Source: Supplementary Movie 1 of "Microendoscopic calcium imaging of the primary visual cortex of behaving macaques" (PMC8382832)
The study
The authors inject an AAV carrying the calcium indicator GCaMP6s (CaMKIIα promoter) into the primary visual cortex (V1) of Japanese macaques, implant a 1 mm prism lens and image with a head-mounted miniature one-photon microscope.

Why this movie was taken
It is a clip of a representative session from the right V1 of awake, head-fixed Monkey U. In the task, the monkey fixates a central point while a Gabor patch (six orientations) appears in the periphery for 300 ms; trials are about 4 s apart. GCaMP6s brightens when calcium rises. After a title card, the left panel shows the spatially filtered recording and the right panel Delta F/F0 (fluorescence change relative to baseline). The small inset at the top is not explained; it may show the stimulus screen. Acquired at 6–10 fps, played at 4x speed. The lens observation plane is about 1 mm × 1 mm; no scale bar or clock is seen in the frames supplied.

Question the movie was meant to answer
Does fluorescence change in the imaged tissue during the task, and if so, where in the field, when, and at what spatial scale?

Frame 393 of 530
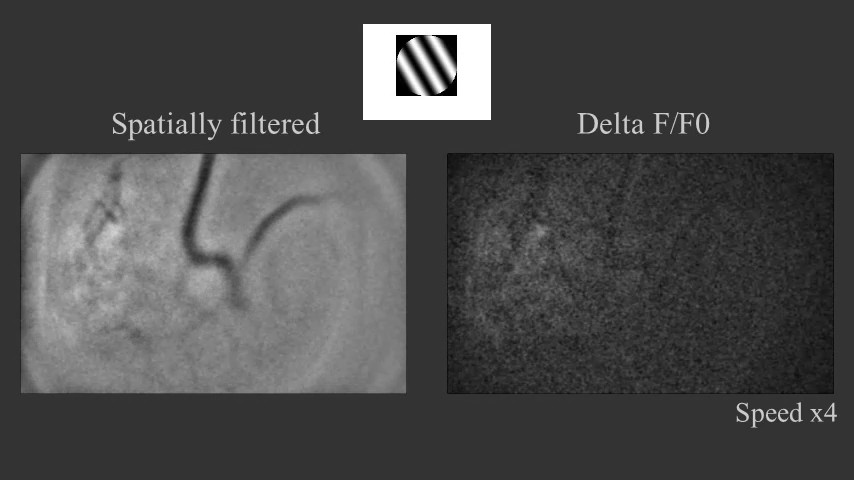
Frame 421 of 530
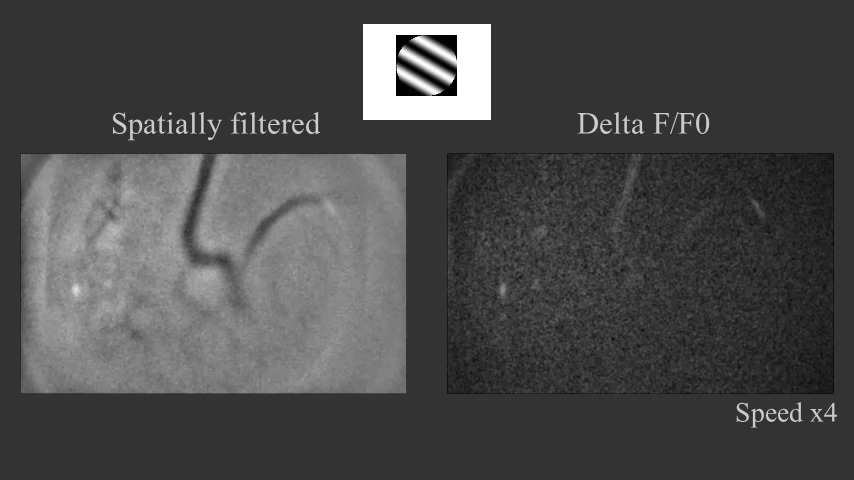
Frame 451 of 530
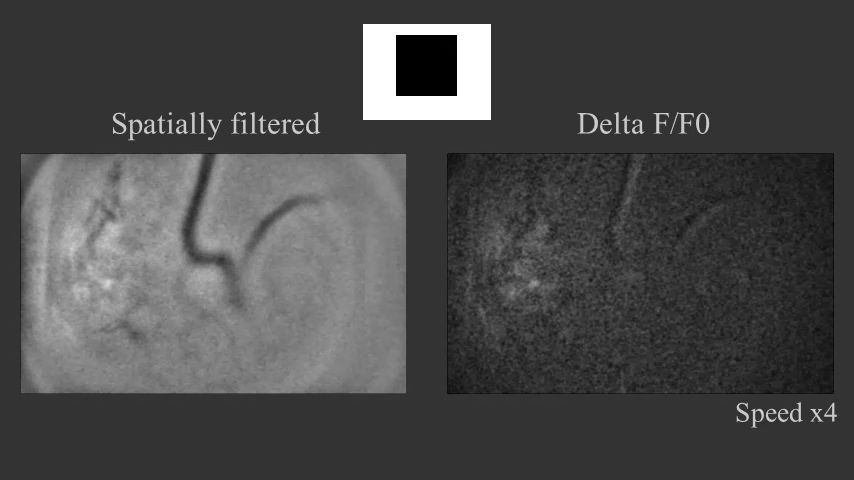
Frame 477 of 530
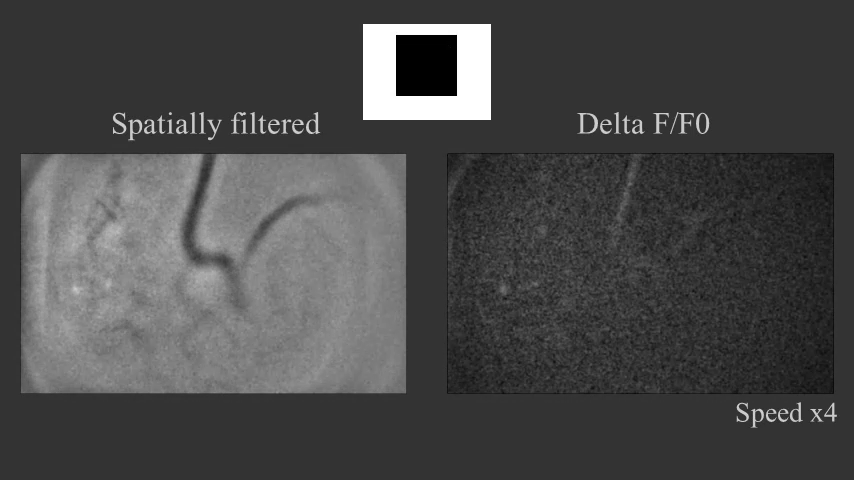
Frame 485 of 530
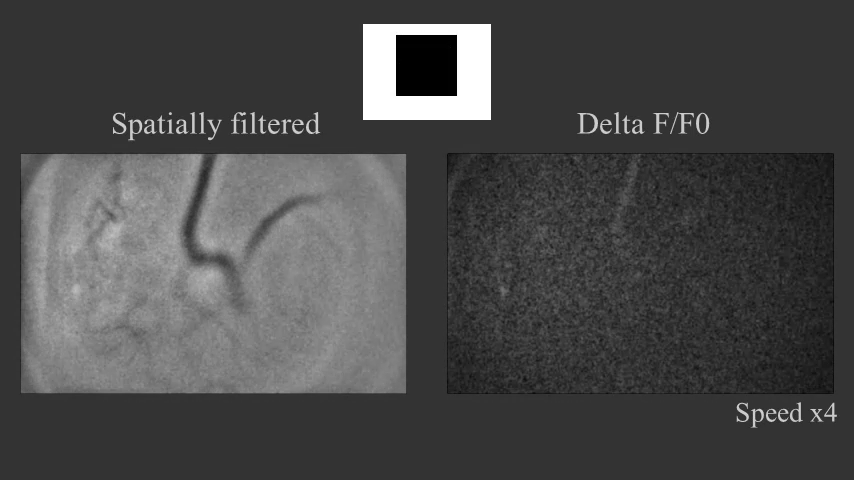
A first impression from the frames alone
A short bright filament lights up where the vessel branch ends, then fades over about two seconds. Seen: a narrow bright streak continues from the branch tip at frame 421 in both the filtered and Delta F/F0 panels. It is weaker at 423 and a faint trace remains in the filtered view at 438. A fainter pale mark at about the same place may be present near frames 91, 287 and 513. It is the only sharp transient in this half of the field, and it coincides with the strongest flash of the remote cell-sized site. Established: GCaMP6s decays over about this time, and one-photon imaging can reveal bright processes. Inference: it could be a dendrite or axon of a labelled cell running beside the vessel, or labelled perivascular tissue such as a leakily expressing glial process. It could also be a change in blood or plasma content at the vessel tip, or an edge exposed by a small shift. The fade and the lack of an equally strong streak on the trunk make a pure rigid shift less attractive, but do not exclude it.

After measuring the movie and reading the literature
Edge streak: a real flash, shape perhaps optical
A short bright streak near a blood-vessel tip in monkey visual cortex really does flash, in four detected events with calcium-like timing, but a weaker streak of similar shape at nearly the same image position in another monkey's movie suggests its thin shape may come from the lens or microscope rather than from a nerve fibre.

What cannot be settled comes first: whether the streak is a cell body or a nerve process needs refocusing, a z-stack or two-photon imaging, and the general rule that edge sources are stretched along the rim failed in both other movies.

The streak itself is real. It brightens from frame 418, peaks at 420, halves by 437 and is near baseline by about 445. It recurs: four onsets were detected, and all three other event maps share the main footprint (r = 0.75-0.86), while three of three control windows do not. Repeated rise and slow fade in one fixed place is what GCaMP6s in an active cell would give. Calcium is inferred, since there is no second channel.

Motion accounts for little. The measured displacement predicts -0.1 grey levels where 13 were seen, and a fit on shift explains 13% of the trace. A dark flank of -4.7 beside the main event is small or absent in the other three. Vessel contrast changes do not match the streak's main events.

Its thin shape may be optical. Three of seven sites at like distance from the assumed lens centre have nearly its length, width and aspect; four do not. Eleven of fourteen elongated sites lie within 30 degrees of the rim direction. But the strong link between distance and elongation from hand-picked sites (0.86) dropped to 0.45-0.51 in 24 automatic ones, and a single shared direction fits almost as well, though the streak does not follow it.

A new check found a weaker streak of similar shape and tilt at nearly the same image position in another monkey's movie, one of the two opened. Only 0.5% of 420 places matched as well, yet its amplitude is marginal and the best chance match was higher. It favours a shape set by field position, or a fixed feature of the microscope, over a fibre following this vessel. The streak does not track whole-field brightness (r = -0.17), which speaks against a passive feature.

I hold the stretched-cell reading at about 55%, a neurite at 22% and a fixed optical feature at 12%. Coincidence with the distant cell-sized site is not shown (one of four onsets, p = 0.28), nor is locking to the gratings.

The paper does not report the streak. Its 12 ROIs are medial, and Figs 5a and 6 have none there. A later macaque study, opened, discards dendritic-looking and vessel-like profiles as routine. What remains is one probable active source that the analysis did not list.

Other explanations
1. Dendrite or axon segment, about 22%. For: thin (5.6 px v 6.3-6.6), isolated, CaMKIIa-driven GCaMP, no soma seen nearby. Against: 3 of 7 rim sites look alike, streak in other2; no resolved propagation. 2. Fixed optical feature (dust, lens edge) that glows with light around it, about 12%. For: other2 coincidence; faint static streak at quiet times (contrast to about 8 grey levels), also expected from resting GCaMP. Against: no link to whole-field brightness (r = -0.17), calcium-like events, absent from other3. 3. Motion or registration, about 3%. Predicted -0.12 grey levels v 13.0 observed; 1 px shifts at most +0.55; displacement at the peak is near zero; a quadratic shift fit explains 13% of the trace (shift r up to 0.31), so motion contributes little. A dark flank of -4.7 at (322,219) exists at the main event, but is -1.2, -0.2 and -1.5 in the other three events while the streak is +9.0, +7.9 and +5.8. 4. Blood or plasma change, about 3%: vessel contrast varies at 318-326 and 400-405, but not matching the streak in the main events. 5. Perivascular glia, about 5%: place fits, promoter and fast onset fit less; no direct test. 6. Coupling to the remote site is not shown: 1 of 4 onsets shared, p = 0.28; r = 0.24, p = 0.12.

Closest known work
Nearest, PMC12192352 (opened by keyword): macaque one-photon microendoscopy; non-somatic profiles, naming blood vessels and dendritic segments, are rejected as routine. Same: such profiles are expected. Differs: motor cortex, no example in the passages read. Left as new: only this one unlisted site. PMC10838304 (opened by keyword): GRIN astigmatism grows with field position; differs: two-photon, mouse, mainly axial elongation. PMC12048154 (opened by keyword): distorted, blurred somata in lateral field; two-photon. PMC8211867 (opened by keyword): macaque dendritic GCaMP signals, elongated ROIs; two-photon, motor cortex. PMC6974354 (search result only): mouse V1 tuft signals.

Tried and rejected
Radius-aspect rule from hand-picked sites: shrinks from 0.86 to 0.45-0.51 in 24 automatic sites. The earlier automatic search included three rim streaks at x about 43 that may be moving filter rings; a check has none at x below 50. Tangential rule in other movies: fails in both. Rigid-shift explanation: fails. Whole-field brightness: r = -0.17. Stimulus locking: onsets 9, 11, 1, 20 frames after the last stimulus, 16-trial average 8.5-10.5 (sem 0.93): none shown, too few events, orientation untested. Coupling to 12 sites: none significant. Decay: five other sites 7-30 frames, streak 31, so at or just beyond the slow end; event at 81 unconstrained (65 +/- 55). Event durations by threshold 25, 7, 27, 5 frames: two are short because the noisy trace recrossed the threshold or the events are small.

